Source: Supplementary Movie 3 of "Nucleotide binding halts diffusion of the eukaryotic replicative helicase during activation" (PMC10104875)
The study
The authors assemble and activate the replicative helicase CMG (Cdc45/Mcm2-7/GINS) from purified budding yeast proteins on a 23.6 kb linear DNA carrying one ARS1 replication origin. They then follow its motion on single DNA molecules with and without nucleotide. No cells are filmed.

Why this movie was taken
It is an example recording with ATP. CMG was assembled and activated in bulk for 15 min, washed in high salt, and eluted. One DNA was held between two optically trapped polystyrene beads at 2 pN and imaged without flow in buffer with RPA, Mcm10 and 5 mM ATP. Green is Cdc45 labelled with LD555, marking CMG; the DNA is unlabelled. Spots are diffraction-limited and may hold one or more labelled helicases; the dye can bleach. Single panel: 2D confocal scans of 50 nm pixels along the horizontal DNA, the scan area reaching the bead edges. One frame every 5 s, printed clock 0 to 430 s. Scale bar 500 nm.

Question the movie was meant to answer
How does the CMG signal on the DNA behave over time when ATP is present?

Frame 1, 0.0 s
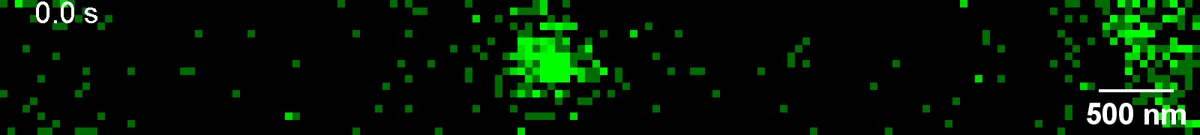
CMG is the motor that unwinds DNA ahead of the eukaryotic replication fork. Its Mcm2-7 ring hydrolyses ATP, and Cdc45 and GINS brace the ring. Mcm2-7 is loaded at origins as a head-to-head double hexamer around duplex DNA. From other work, Cdc45 and GINS then join, and activation with Mcm10 leads each ring to expel one strand, so that two sister CMGs can pass each other and move apart, translocating 3′ to 5′ on the leading-strand template. RPA coats the exposed single strands. Here there is no polymerase, so any travel would be by helicase alone, and ATP tests whether the complexes leave their starting site.

At the start, labelled Cdc45 is held in one compact cluster near the middle of the tethered DNA, with only scattered single counts along the rest, so CMG survived the high-salt wash and sits at a single place. The cluster is a few hundred nanometres across, with its densest part to one side, and could be a single CMG, a sister pair, or several complexes too close to resolve. Its display is saturated, so brightness cannot give the number. The origin is unmarked and one frame shows no motion, so whether this CMG is at ARS1 or already unwinding is open. The signal at the tether's end is the bead edge.

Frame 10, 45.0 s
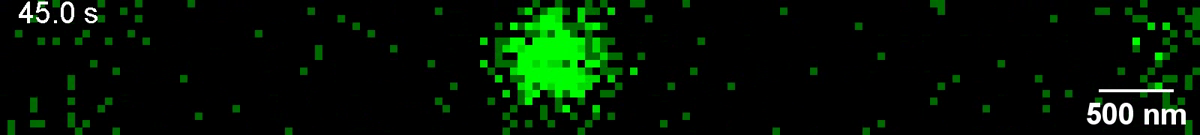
CMG stays bound at the same place for 45 s in ATP, with no resolved travel or splitting. The Cdc45 cluster keeps its centre to within about a pixel and never separates into two, and no Cdc45 signal persists elsewhere on the DNA. It looks fuller than at the start, but its outline had already widened by 10 s and then fluctuated, so this is not steady spreading. The off-centre dense part I noted at the start does not persist and was probably photon noise.

This does not show that the motor is idle. At 2 pN one pixel spans roughly 150 bp. In other work yeast CMG moves along single-stranded DNA at 5-10 bases per second, while isolated Drosophila CMG, with long pauses, averages only 0.1-0.5 bp per second when unwinding (PMC7382467). A few hundred base pairs of unwinding, or sisters just starting to part, could therefore hide within this blurred spot. A paused or not fully activated complex would look the same. The persistent signal does argue against rapid dissociation or free sliding along the duplex.

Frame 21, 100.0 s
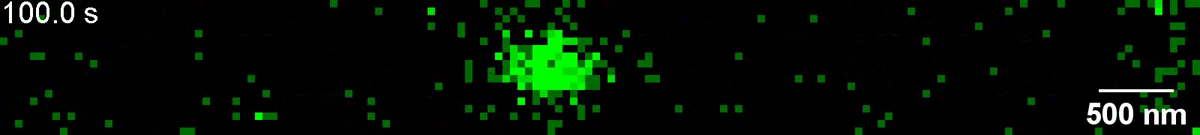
CMG still holds its site after 100 s in ATP, and the lack of movement now says more than it did at 45 s. The Cdc45 cluster stays centred to within about a pixel along the DNA, does not widen along that axis or split, and leaves no Cdc45 elsewhere. One helicase unwinding steadily at about 5 bp per second would have advanced roughly 500 bp, about three pixels, by now, and two diverging sisters would have broadened the cluster. Steady travel at that speed therefore looks unlikely so far; CMG is probably paused, moving more slowly, or not fully activated, though net unwinding of a hundred or so base pairs could still be hidden.

The cluster looks smaller than at 45 s, but it shrank at 65 s and filled out again by 80 s, so this gives no evidence of lost helicases or lasting bleaching. The brief dark lines across it at 70 and 80 s probably reflect dye blinking or sideways thermal motion of the DNA.

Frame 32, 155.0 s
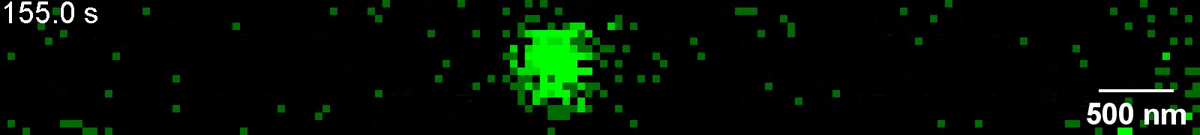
CMG still holds the same site after 155 s in ATP, which makes steady fork-like travel less likely again. The Cdc45 cluster keeps its centre along the DNA to within about a pixel, and its changes in fullness come and go between scans. At 5 bp per second, one helicase would by now have advanced nearly 800 bp, about five pixels, and two diverging sisters would be some 500 nm apart, far enough to resolve. Neither is seen, so this CMG is probably stalled, very slow or incompletely activated; the frames cannot say which, and a shift of 100 bp or so remains hidden.

At 135 s a short row of Cdc45 counts appears beside the cluster, but it is gone by 145 s while the cluster stays in place. A departing helicase should have persisted, so this is more likely a labelled molecule passing briefly or noise. The lasting signal gives no sign of wholesale dissociation or bleaching.

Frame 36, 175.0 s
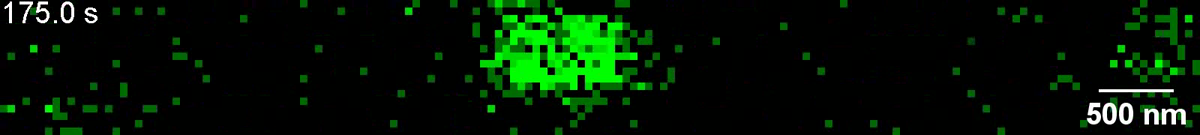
CMG is no longer a single compact spot: the labelled helicases now occupy two positions that are not yet cleanly resolved. At 160 s the Cdc45 cluster is still within its earlier range of widths, but at 165 s it widens in both directions along the DNA, and the widening holds at 170 and 175 s. The signal fits two unequal centres better than one broad patch, about 350 nm apart at 165 s and about 430 nm by 175 s. This weakens my view that all the CMG here was stalled or incompletely activated.

Two sister CMGs diverging from a shared site would give this pattern, but so would separate complexes that had been too close to resolve. Most of the change falls within about 10 s, far faster than 5 bp per second, so a sudden release, brief sliding on duplex DNA or a change in which dyes are emitting must all be considered. The last matters because the total Cdc45 signal also rises by roughly half as the cluster widens: a dark dye may have recovered, or another labelled helicase may have joined, though none is seen approaching along the DNA. Continued outward travel would favour translocation; a return would favour diffusion.

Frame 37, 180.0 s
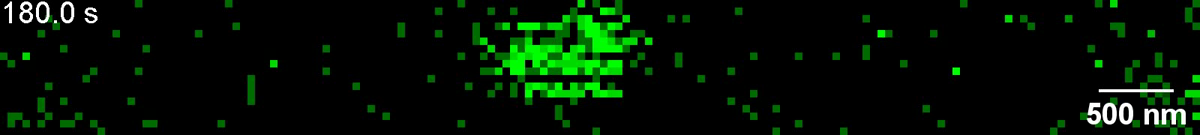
The labelled CMGs have not visibly moved further apart in these 5 s, but they have not fallen back together either. The Cdc45 signal still spans roughly 900 nm along the DNA, with both edges within about a pixel of where they were, so the broadening that began at about 165 s persists. That favours a real change in helicase position over a passing fluctuation. It does not yet separate ATP-driven travel from sliding, because unwinding at several base pairs per second would shift a helicase by well under a pixel in one scan.

The Cdc45 signal is sparser, especially in the upper part of one half, so fewer photons came from the same stretch of DNA. Blinking, bleaching of one of several dyes, or loss of a helicase could explain this, and only later scans can tell. A dark scan line crosses nearly the whole cluster; independent dyes would rarely go dark together, so brief sideways DNA motion is a likelier cause there. Two separate CMG centres remain unresolved.

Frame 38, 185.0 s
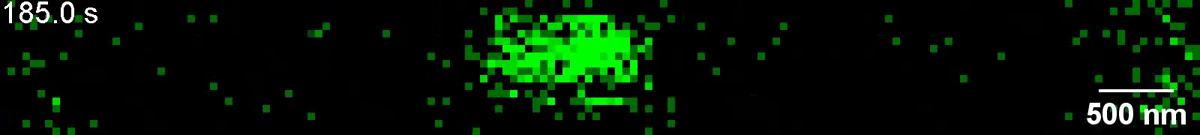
The labelled CMGs stay spread over the same stretch of DNA, and the signal missing at 180 s has largely returned. The Cdc45 cluster is fuller again and still spans roughly 900 nm, with its edges within one or two pixels of their earlier places. The recovery argues that the dimming was mostly reversible, from dye blinking, sideways DNA motion or photon noise, rather than bleaching or loss of a helicase.

Cdc45 counts are now much denser in one half than in the other. If two groups of CMG are present, they may carry unequal numbers of active dyes, but a blink in the sparser half would look the same, and no gap resolves two centres. The broadening has now lasted about 20 s without falling back, which is easier to explain by helicases holding separate positions than by free back-and-forth sliding. Further outward travel is not evident, so whether ATP-driven unwinding produced the separation remains open.

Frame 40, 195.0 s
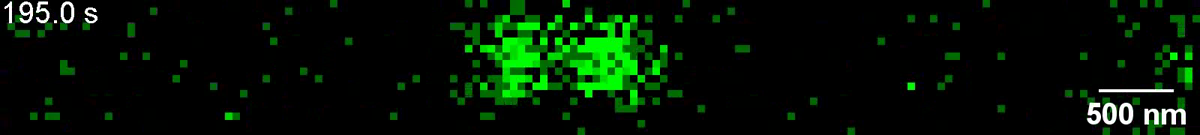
CMG now sits in two groups on the DNA, so the broadened signal of the last half minute probably came from at least two helicase complexes at different positions. At 190 s a thin, sparse strip already divides the Cdc45 cluster. By 195 s two dense centres stand roughly 600 nm, or about 1.8 kb, apart, with a thinly populated stretch between them. At 185-190 s the best-fitting centres were only some 480 nm apart, and each shifts outward by about a pixel or slightly more. The gap therefore probably reflects movement in both directions and not just dimming of a dye in the middle, although the shift of each group alone is near the error.

The halves are now closer in density, so the strong imbalance I noted at 185 s was probably partly blinking. Averaged from time zero, 5 bp per second per sister would give this spacing, but the late, abrupt broadening does not fit steady unwinding. Sisters moving in a burst, or separate complexes sliding apart, remain possible.

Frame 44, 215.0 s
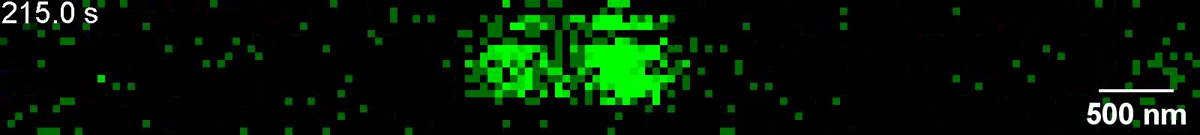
CMG now holds two separate positions, and the groups appear to be drawing further apart in ATP. The gap between the Cdc45 centres persists through the next four scans, though scattered counts still bridge it, so it is not just a passing blink of a dye in the middle. Their spacing grows from about 600 to 690 nm, almost entirely because the denser group shifts outward by about two pixels in small steps; the other moves by less than a pixel, which is within error.

The movement runs away from the partner without an obvious return, which favours directed translocation over free sliding. Sister CMGs moving independently, one faster or less paused, would explain the asymmetry. However, about 300 bp in 20 s, or some 15 bp per second, is still faster than the 5 bp per second I assumed, and brief sliding could look directed. The denser group probably carries more active dyes; the dark line crossing both at 215 s again suggests sideways DNA motion.

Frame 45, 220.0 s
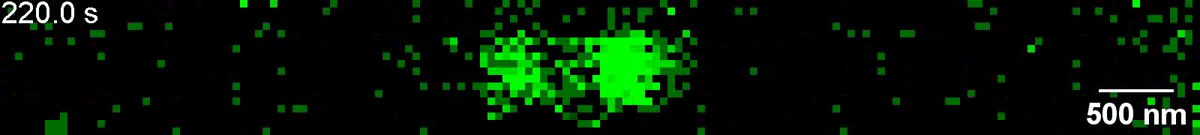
The two CMG groups hold their separation over these 5 s, with no resolved step in either direction. The Cdc45 centres remain about 700 nm apart, roughly 2.1 kb at my earlier scale, and any shift in either group is well under a pixel, within error. At 5 bp per second a helicase would add only about 25 bp per scan, so a still frame cannot distinguish a pause from continued slow unwinding. The denser group has kept the ground it gained since 195 s, which mildly favours directed movement over free sliding, although one more scan is a weak test.

The dark line across both groups at 215 s is gone, as expected for a brief sideways excursion of the DNA rather than dye loss. Each group is now a compact spot, and Cdc45 remains denser in one, so unequal numbers of active dyes, and perhaps of helicases, still seem likely. Scattered counts between them could be overlapping blur or a dim third complex.

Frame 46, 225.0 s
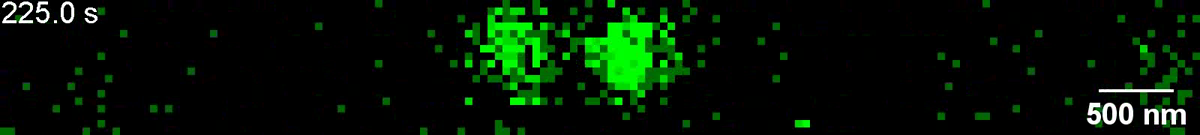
The two CMG groups keep their places along the DNA to within error, now about 700-750 nm apart with neither centre shifted by more than about a pixel. Any widening over these 5 s is too small to tell from noise. Unwinding at 5 bp per second would add only about a third of a pixel per helicase since 215 s, so slow progress is not excluded.

Both groups sit a pixel or two to the same side of the DNA axis compared with 220 s. A shared sideways shift points to motion of the tether or scan, not of helicases along their track. The stretch between the groups now holds fewer Cdc45 counts, which makes the dim third complex I suggested less likely; overlapping blur or photon noise explains those counts better, though a dye there could be blinking. The sparser group remains present, with no evidence that it is dissociating.

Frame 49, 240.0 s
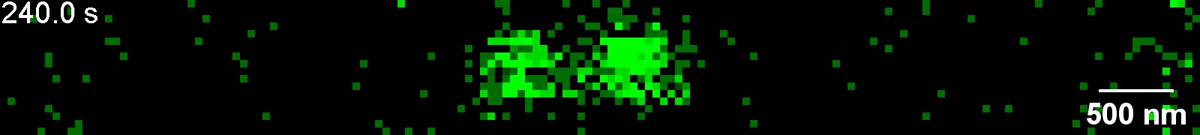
The two CMG groups stay apart for another 15 s, with their Cdc45 centres now roughly 740 nm apart. Scan-to-scan changes are within error, but since 215 s the denser group has edged outward by about a pixel, while the other has not moved measurably. That is roughly 200 bp in 25 s, or 7 ± 3 bp per second, against some 15 bp per second over the 20 s before. If this is translocation, it has probably slowed without stopping, and its present speed is compatible with the 5 bp per second I assumed for unwinding.

Neither group wanders back toward its partner, which further weakens free sliding as an explanation: these complexes are probably held on the DNA, whether unwinding slowly or stalled. The sparser group dims at 235 s and refills by 240 s, so blinking, sideways DNA motion or photon noise explains that better than bleaching or helicase loss.

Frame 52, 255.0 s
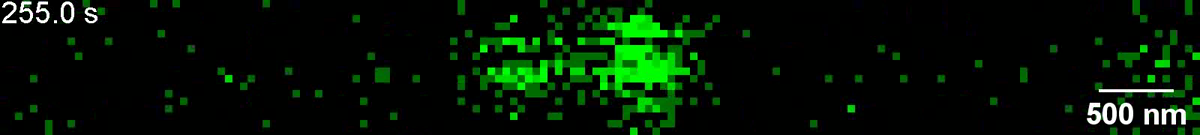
The two CMG groups remain on separate stretches of DNA and drift apart by at most a pixel or so over these 15 s. Their Cdc45 centres are now about 750-800 nm apart, because the denser group sits slightly further outward while its partner stays put. That step is close to localisation error. It would suit continued slow outward unwinding, since 5 bp per second adds about half a pixel per helicase in this time, but it would also suit a pause. Neither group turns back, in line with helicases held on their track.

The sparser group thins at 245 s, becomes a compact spot nearly as dense as its partner at 250 s, then thins again. The dark scan lines through it at 255 s do not cross the other group, so blinking of its own dye or dyes is likelier here than sideways DNA motion. Its recovery at 250 s argues against helicase loss at 245 s; the latest dimming needs later scans. At 250 s the stretch between the groups is nearly empty, further weakening a third complex there.

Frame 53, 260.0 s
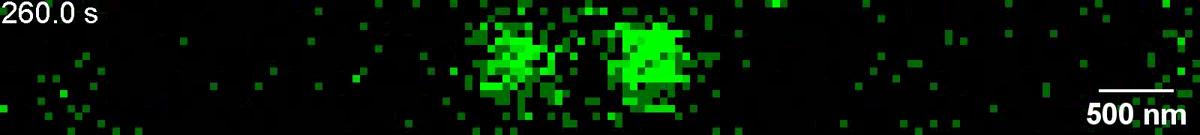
Both CMG groups remain bound and are now cleanly separated, so the sparser one had dimmed rather than left the DNA. Its Cdc45 signal refills within one scan at the same place, to within about a pixel, which fits blinking or photon noise better than bleaching or helicase loss. The other group is still denser, so unequal numbers of active dyes remain likely.

The Cdc45 centres are now roughly 860 nm apart, about 2.6 kb. The change since 255 s is only a pixel or two and partly error, but it continues the outward trend. Since 215 s the spacing has grown by about 170 nm, or some 500 bp in 45 s. Two sisters each unwinding at 5 bp per second would give a similar total, but nearly all of the gain belongs to the denser group, which has averaged about 11 bp per second while its partner stayed put. ATP-driven translocation by one complex therefore fits better than equal sister movement. The stretch between them is nearly empty, so a third complex there looks unlikely.

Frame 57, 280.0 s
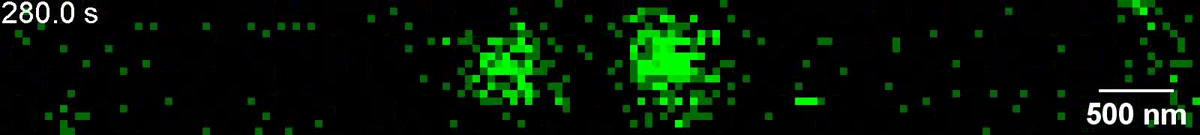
The denser CMG group has moved further along the DNA, away from its partner. Its Cdc45 centre shifts outward by two to three pixels over these 20 s, mostly after 265 s, and its inner edge retreats with it, so the whole group moves. The sparser group stays within about a pixel, which argues against drift of the tether. Their spacing is now roughly 1.05 µm.

The repeated outward movement strengthens the case for ATP-driven translocation over free sliding. The roughly 450 bp covered corresponds to more than 20 bp per second, faster than the 11 bp per second of the preceding stretch and well above my assumed 5 bp per second, so this complex changes speed without turning back. The base-pair conversion is rough, because RPA-coated single strands would not have duplex length. Probably one sister is advancing while the other is stalled or slow, though separate complexes remain possible.

The sparser group dims at 280 s but stays bound. A short row of Cdc45 counts beyond the denser group is confined to one scan, so it is probably a brief encounter or noise.

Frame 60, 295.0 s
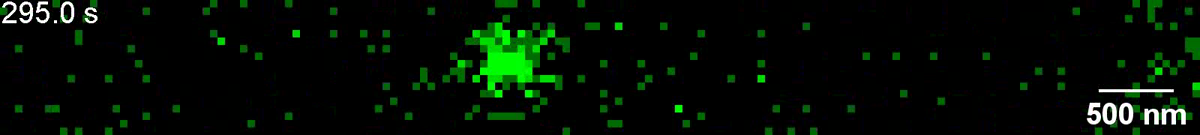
One CMG group has lost its Cdc45 signal, while its partner stays bound at the same site. The lost group was the denser, moving one. Its centre edges about two pixels further outward by 290 s, to about 1.15 µm from its partner, consistent with continued translocation. By 295 s only background counts remain there.

The partner refills in the same scan, so tether breakage or lost focus is unlikely. No new Cdc45 spot appears further along the DNA, which argues against a resolved slide elsewhere. The partner is no denser than in some earlier scans, so a merger is not evident.

Dye bleaching, a long blink or release of the helicase would all look like this, and only a return could identify a blink. Complete loss between consecutive scans would fit one active dye. However, this group had stayed on average about 1.6 times as bright as its partner since they parted, which suggests more than one dye; several dyes vanishing together would point to release of the whole complex. The frames do not settle which.

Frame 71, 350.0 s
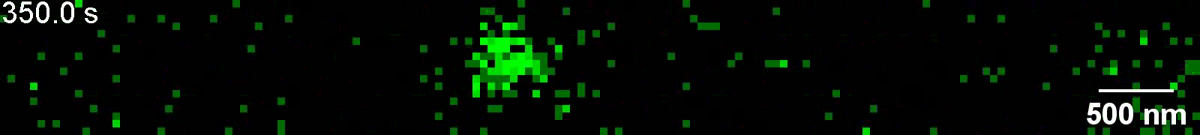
The remaining CMG stays bound and almost stationary for another 55 s in ATP, while its lost partner does not return. The Cdc45 centre stays within about a pixel along the DNA. Steady unwinding at 5 bp per second would have added about 275 bp here, just under two pixels. Since the groups separated at about 195 s, it should have covered nearly 800 bp, yet this group has edged outward by only about 80 nm, roughly 250 bp. It is therefore probably stalled, very slow or incompletely activated, so the growth in separation since then came mainly from its partner.

No Cdc45 spot reappears in the scans shown, at the partner's last position or further along the DNA. A long blink is now less likely than bleaching or helicase release, which these frames cannot tell apart.

The remaining signal thins around 315-320 s and refills by 330 s, without lasting dye loss. Cdc45 rows separated by dark lines at 340 s fit blinking or sideways DNA motion, not travel along the track.

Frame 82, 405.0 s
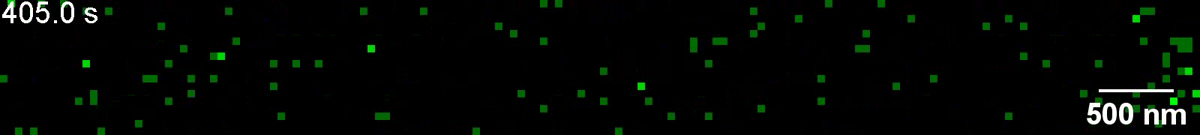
The last labelled CMG goes dark without having travelled: its Cdc45 signal stops partway through the 360 s scan. The signal lies at its usual place along the DNA, to within about a pixel, but fills only the upper scan lines and then ends sharply. The image is built line by line, so this probably captures a loss within a fraction of a scan, in one step. No spot returns here or elsewhere in the scans shown through 405 s, much longer than the earlier blinks.

One-step loss fits a single active dye bleaching, or release of a helicase carrying it. This group had kept a roughly constant average brightness since its partner vanished, which also suits one dye. The partner ended as abruptly but had been about 1.6 times brighter, so one labelled CMG per group, perhaps a sister pair, is plausible but not established. Bleaching is likely after minutes of scanning, but release or tether breakage cannot be excluded, since the DNA is unlabelled. A dark CMG could still be bound, so the helicase's lifetime is at least as long as its signal.

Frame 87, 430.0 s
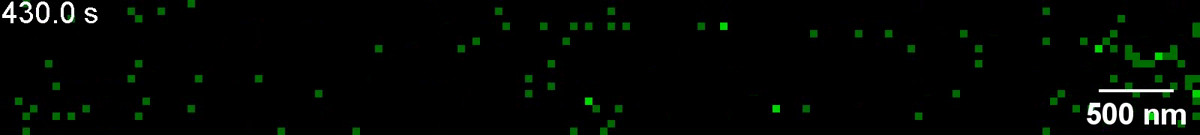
No labelled CMG returns to the DNA in the last 25 s. Including the earlier dark scans, Cdc45 has now been absent for about 70 s since the second group went dark, so a long blink is less likely than bleaching or helicase release. A loose scatter of counts near mid-tether at 430 s is far sparser than the former CMG spots, and with no later scan it cannot be told from noise. The extra counts toward one end lie at the bead edge and fluctuate, with no spot moving there along the DNA, so they do not suggest an arriving helicase.

Overall, with ATP, CMG stayed together for about 160 s, then separated into two groups. One moved outward in uneven steps to about 1.15 µm from a nearly stationary partner. This fits ATP-driven translocation by one complex, probably with pauses, but sister identity, unwinding and the cause of signal loss remain unproven without DNA or RPA labels and a no-ATP comparison.

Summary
CMG is the ATP-driven ring helicase that opens DNA at replication forks. In other work, sister CMGs assembled at one origin pass each other and travel apart. Here, labelled Cdc45 stayed in one cluster without resolved travel until about 160 s. At 165 s the cluster broadened abruptly in both directions while its total signal rose by about half, and by 195 s it had become two groups about 600 nm apart. They ended up on opposite, unequal sides of the starting site. By 280 s one centre lay about 0.8 µm away and the other about 0.3 µm; most of the nearer group's displacement came with the initial split, and it crept only about 80 nm after 195 s. The farther group advanced at an average of about 15 bp per second, reaching 1.15 µm from its partner by 290 s. Its signal vanished by 295 s, and the partner's partway through the 360 s scan. Neither returned by 430 s. The two groups are probably sister CMGs, which then bleached or left the DNA.

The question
With ATP, the CMG signal holds its place, splits into two groups that move apart without obvious reversal, then disappears. The movie answers the question clearly for the visible behaviour of this one molecule: a single cluster at 0 s, broadening at 180 s, two groups at 220 s, wider separation at 280 s and no lasting spot by 430 s. It answers only partly for mechanism. The farther group moved outward over every 20 s interval after the groups resolved. In the paper's example without ATP (Supplementary Movie 2), a CMG spot stayed nearly still for some 200 s and then wandered both ways by up to several hundred nanometres in 20 s. In its other ATP example (Supplementary Movie 1), one spot advanced over 2 µm in one direction with pauses. The contrast supports directed, ATP-dependent movement over free sliding, but a still phase alone is not specific to ATP. Unwinding is not shown, because neither DNA nor RPA is labelled, and many molecules are needed. The disappearance does not measure helicase lifetime.

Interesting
First, separation began only after about 160 s, with an abrupt split, then continued at changing speed. The total Cdc45 signal rose from roughly two to three times that of the last single spot as the split began. Activation, perhaps strand expulsion or sister passing, may limit departure, but a dark dye may also have recovered, or another labelled helicase joined. Confidence is moderate for the timing and the rise, low for the cause. Measuring lag times and intensities across many molecules while varying Mcm10 and ATP would test this.

Second, the groups travelled unequally. From 165 to 290 s the faster one covered some 640 nm, about 2 kb, speeding up from about 11 to 27 bp per second near the end. This exceeds the 5-10 bases per second reported for yeast CMG on single strands (PMC7382467). Sisters may work independently, or the fast one may be moving along duplex DNA without unwinding it, since yeast CMG can track with force on duplex (PMC6634965). Confidence is moderate for the asymmetry, low for the mode. Labelled RPA, tracked with Cdc45, would show whether single strands appear behind each helicase.

Third, both signals ended abruptly. This fits one active dye in the nearer group, but the farther one averaged about 1.6 times brighter, so it may have carried more than one dye and been released whole. Confidence is moderate for abrupt loss and unequal brightness, low for the cause. Counting bleaching steps, varying laser dose, and labelling Mcm2-7 with a second dye would help.

